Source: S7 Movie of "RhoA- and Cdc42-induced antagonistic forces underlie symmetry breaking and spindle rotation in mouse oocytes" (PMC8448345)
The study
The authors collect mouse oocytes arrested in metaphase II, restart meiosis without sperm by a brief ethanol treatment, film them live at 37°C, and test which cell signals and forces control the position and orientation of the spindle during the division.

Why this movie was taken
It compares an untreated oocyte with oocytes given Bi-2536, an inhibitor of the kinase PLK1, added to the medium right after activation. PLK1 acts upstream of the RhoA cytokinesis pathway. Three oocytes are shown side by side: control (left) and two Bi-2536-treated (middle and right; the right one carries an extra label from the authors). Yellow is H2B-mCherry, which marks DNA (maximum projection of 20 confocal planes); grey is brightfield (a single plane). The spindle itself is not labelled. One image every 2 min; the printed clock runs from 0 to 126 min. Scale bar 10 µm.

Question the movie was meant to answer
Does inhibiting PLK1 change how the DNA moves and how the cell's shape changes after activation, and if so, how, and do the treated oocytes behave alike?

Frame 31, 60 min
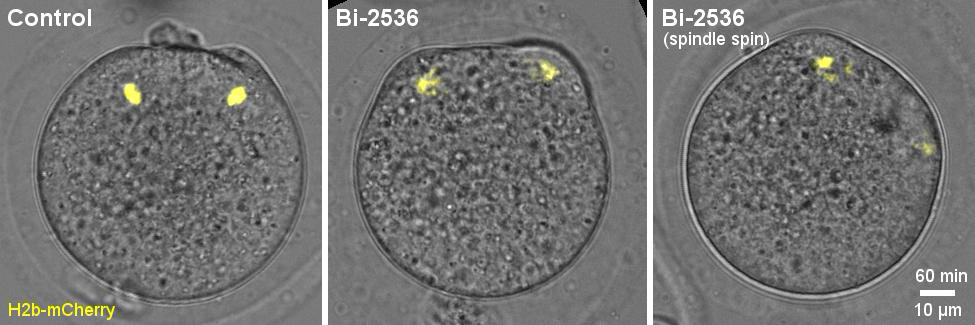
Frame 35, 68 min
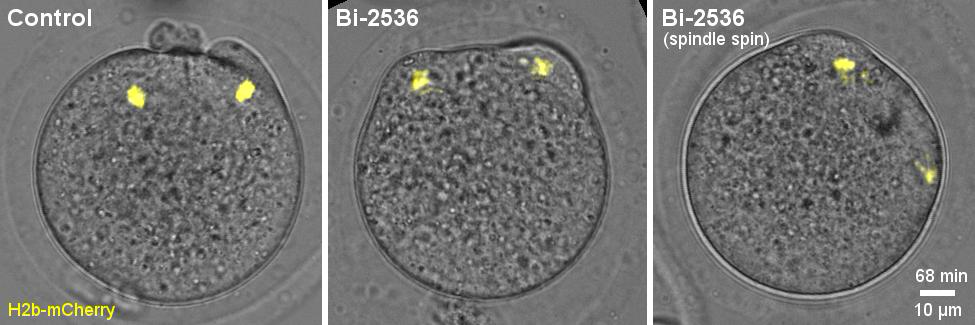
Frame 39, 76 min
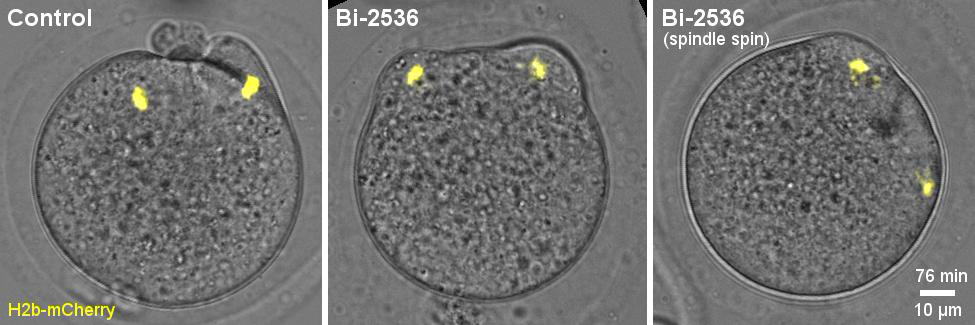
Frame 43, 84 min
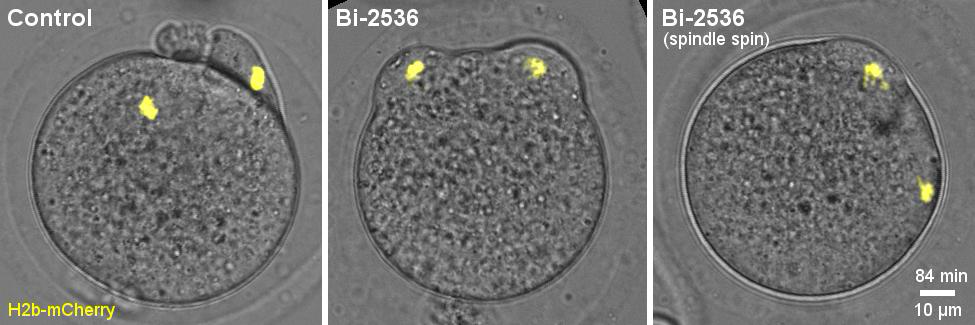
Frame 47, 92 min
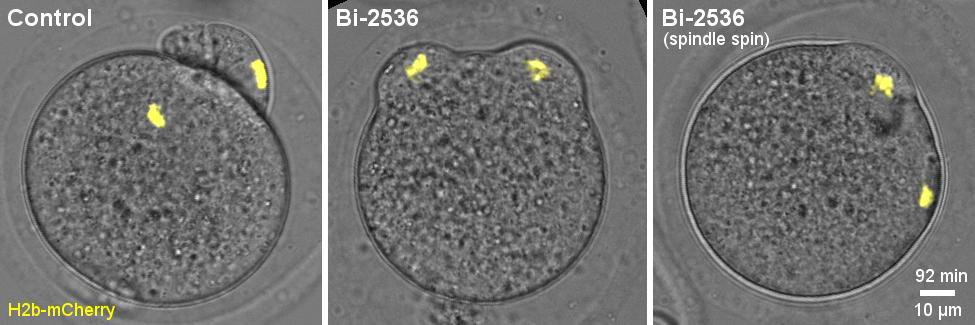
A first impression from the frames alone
The spin has two phases: both sets race at first, then the trailing set keeps crawling after the leading set nearly stalls. Seen, using the note measurements: the leading set falls from about 1 µm/min before 68 min to about 0.4 µm/min or less afterwards, while the trailing set slows much more gradually, from about 0.6 to about 0.3 µm/min at the end. Separation peaks near 39 µm and then shortens to about 31 µm. The moving cortical bump belongs to the trailing set. Inference: late movement is not rigid rotation. The trailing set may propel itself along the cortex, or push the leading one through a spindle that shortens or buckles. Early leading-set speed probably includes anaphase elongation. The authors label the spin, but the two phases and the unequal motors are not in the background. Projection could hide depth changes, particularly of the leading set.

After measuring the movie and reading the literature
Sliding spindle: front brakes first, rear catches up
In one drug-treated mouse egg whose dividing chromosomes slide around the cell edge, the sliding drops nearly threefold at about 70 minutes, just as the two chromosome groups stop moving apart and begin to draw together, so the front group almost stops while the rear group keeps coming.

First, what could not be tested: only one spinning egg is available, seen in projection, without actin or microtubule labels. Cause is therefore untested.

With PLK1 blocked, no furrow pushes the spindle inward, and in the right-hand egg the spindle slides around the cell edge. The first reader said both chromatid sets move fast at first, then the front one nearly stops while the rear one crawls on.

The pixels agree (1 of 1 spinner). The front set moves at about 0.95 µm/min until 68 min, then 0.27 and finally 0.19; the rear set eases from 0.68 to 0.38. The front set breaks sharply at 70.5 min, the rear slows smoothly; thresholds do not matter between 15 and 50. Separation falls from 38.9 to 30.6 µm. The only clear bump travels with the rear set. Two corrections: the front set never quite stops, and before about 40 min the rear set barely moved. Rolling of the egg is excluded. The front set brightens fourfold across the break, so depth movement may sharpen it, but cannot explain the whole slow phase.

The interpretation is partly supported. Late movement is not rigid rotation, but unequal motors are not required. The pair's drift slows at 72.7 min, just after elongation turns to shortening at 68.5 min. Elongation speeds the front set and holds back the rear; shortening does the opposite. A new test gives partial support: the 'non-spinning' treated egg also drifts, by 16°, and halts at 68.1 min, near its own length break at 64.8 min. Its front set brakes first there too. So drift and elongation end together in 2 of 2 treated eggs.

Several measurements go against a simple story. In the middle egg the rear set stops by about 76 min, so the long crawl is 1 of 2. Shortening there is only 7%, against 21%. Late shortening is clear in 4 of 7 other eggs, partial in 1, absent or reversed in 2, and the authors' averaged curves are roughly flat. The control's length break is about 15 min later. An egg with cap signalling and contraction both inhibited still drifts, with both sets turning at similar rates, so cortical caps may not be needed for drift, though they persist under Bi-2536.

The source paper states the spin and its late stop, shows this egg, and plots only the midpoint's maximum spin angle. Cap protrusion dragging one pole and non-uniform anaphase spindle speed are known in related settings. What remains is per-set timing in two eggs. Existing 3D tracks of the other spinners, aligned to maximum separation, would settle it.

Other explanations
1. Rear set self-propelled by its own cap, pulling itself or pushing the front set. For: the only clear bump travels with it; residual 0.5 °/min drift; shortening larger than in the other treated egg. Against: middle egg has bumps over both sets and its rear set stops by about 76 min; pushing alone would not obviously shorten the spindle by 8 µm; brightfield is one plane, so a leading bump may be missed. About 20%; can coexist with the best explanation. 2. Front set anchored or blocked at about 70 min while the spindle contracts toward it. For: sharp break only in front set; front set also brakes first in the middle egg. Against: front set still moves 0.2 µm/min in the right egg and backs up slightly in the middle one; no obstacle seen. About 10%. 3. Projection: front set turns into depth. For: brightness rises 4x across the break. Against: radius bound over 56 min; the same order of braking in the middle egg. Sole cause about 5%; contribution to sharpness likely. 4. Egg rolling or stage drift: excluded.

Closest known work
Nearest: PMC8448345 (opened; source): same egg, spin and its eventual stop; midpoint angle only. Left as new: per-set speeds, coincidence of drift slowing with the end of elongation in 2 of 2 treated eggs, rear set catching up in 1. PMC3179692 (passages read): cortical caps protrude and one pole is dragged by the cap in mouse meiosis II; perpendicular rotation, not tangential spin. PMC7341875 (passages read): mouse oocyte spindle speed is non-uniform, accelerating transiently after anaphase onset; migration into the cortex, Nampt depletion. PMC9993042 (passages read): Plk1 inhibitors do not dissolve an established metaphase II cap; no spin found in those passages. Not opened, abstract openings only: PMC6168559 (post-anaphase migration and protrusion); PMC1853238 (Plk1 inhibition blocks anaphase B elongation in vertebrate cells, unlike these eggs). Wang et al, cited by the source, was not retrieved.

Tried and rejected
Rolling and stage drift. Repeated frames. Threshold artefact: breaks stable at thresholds 15-50; at 50 the dim early set is lost (30-46 min values unusable) and at 80 tracking failed because the dim early signal vanished. Projection as sole cause. Smooth deceleration of leading set rejected; of trailing set not rejected. Long rear crawl in the middle egg: not found. Universal late shortening: rejected, clear in only 4 of 7. Caps as the necessary driver of drift: not supported by the Y-27632+Cdc42T17N egg, whose sets turn at similar rates without shortening, then reverse.

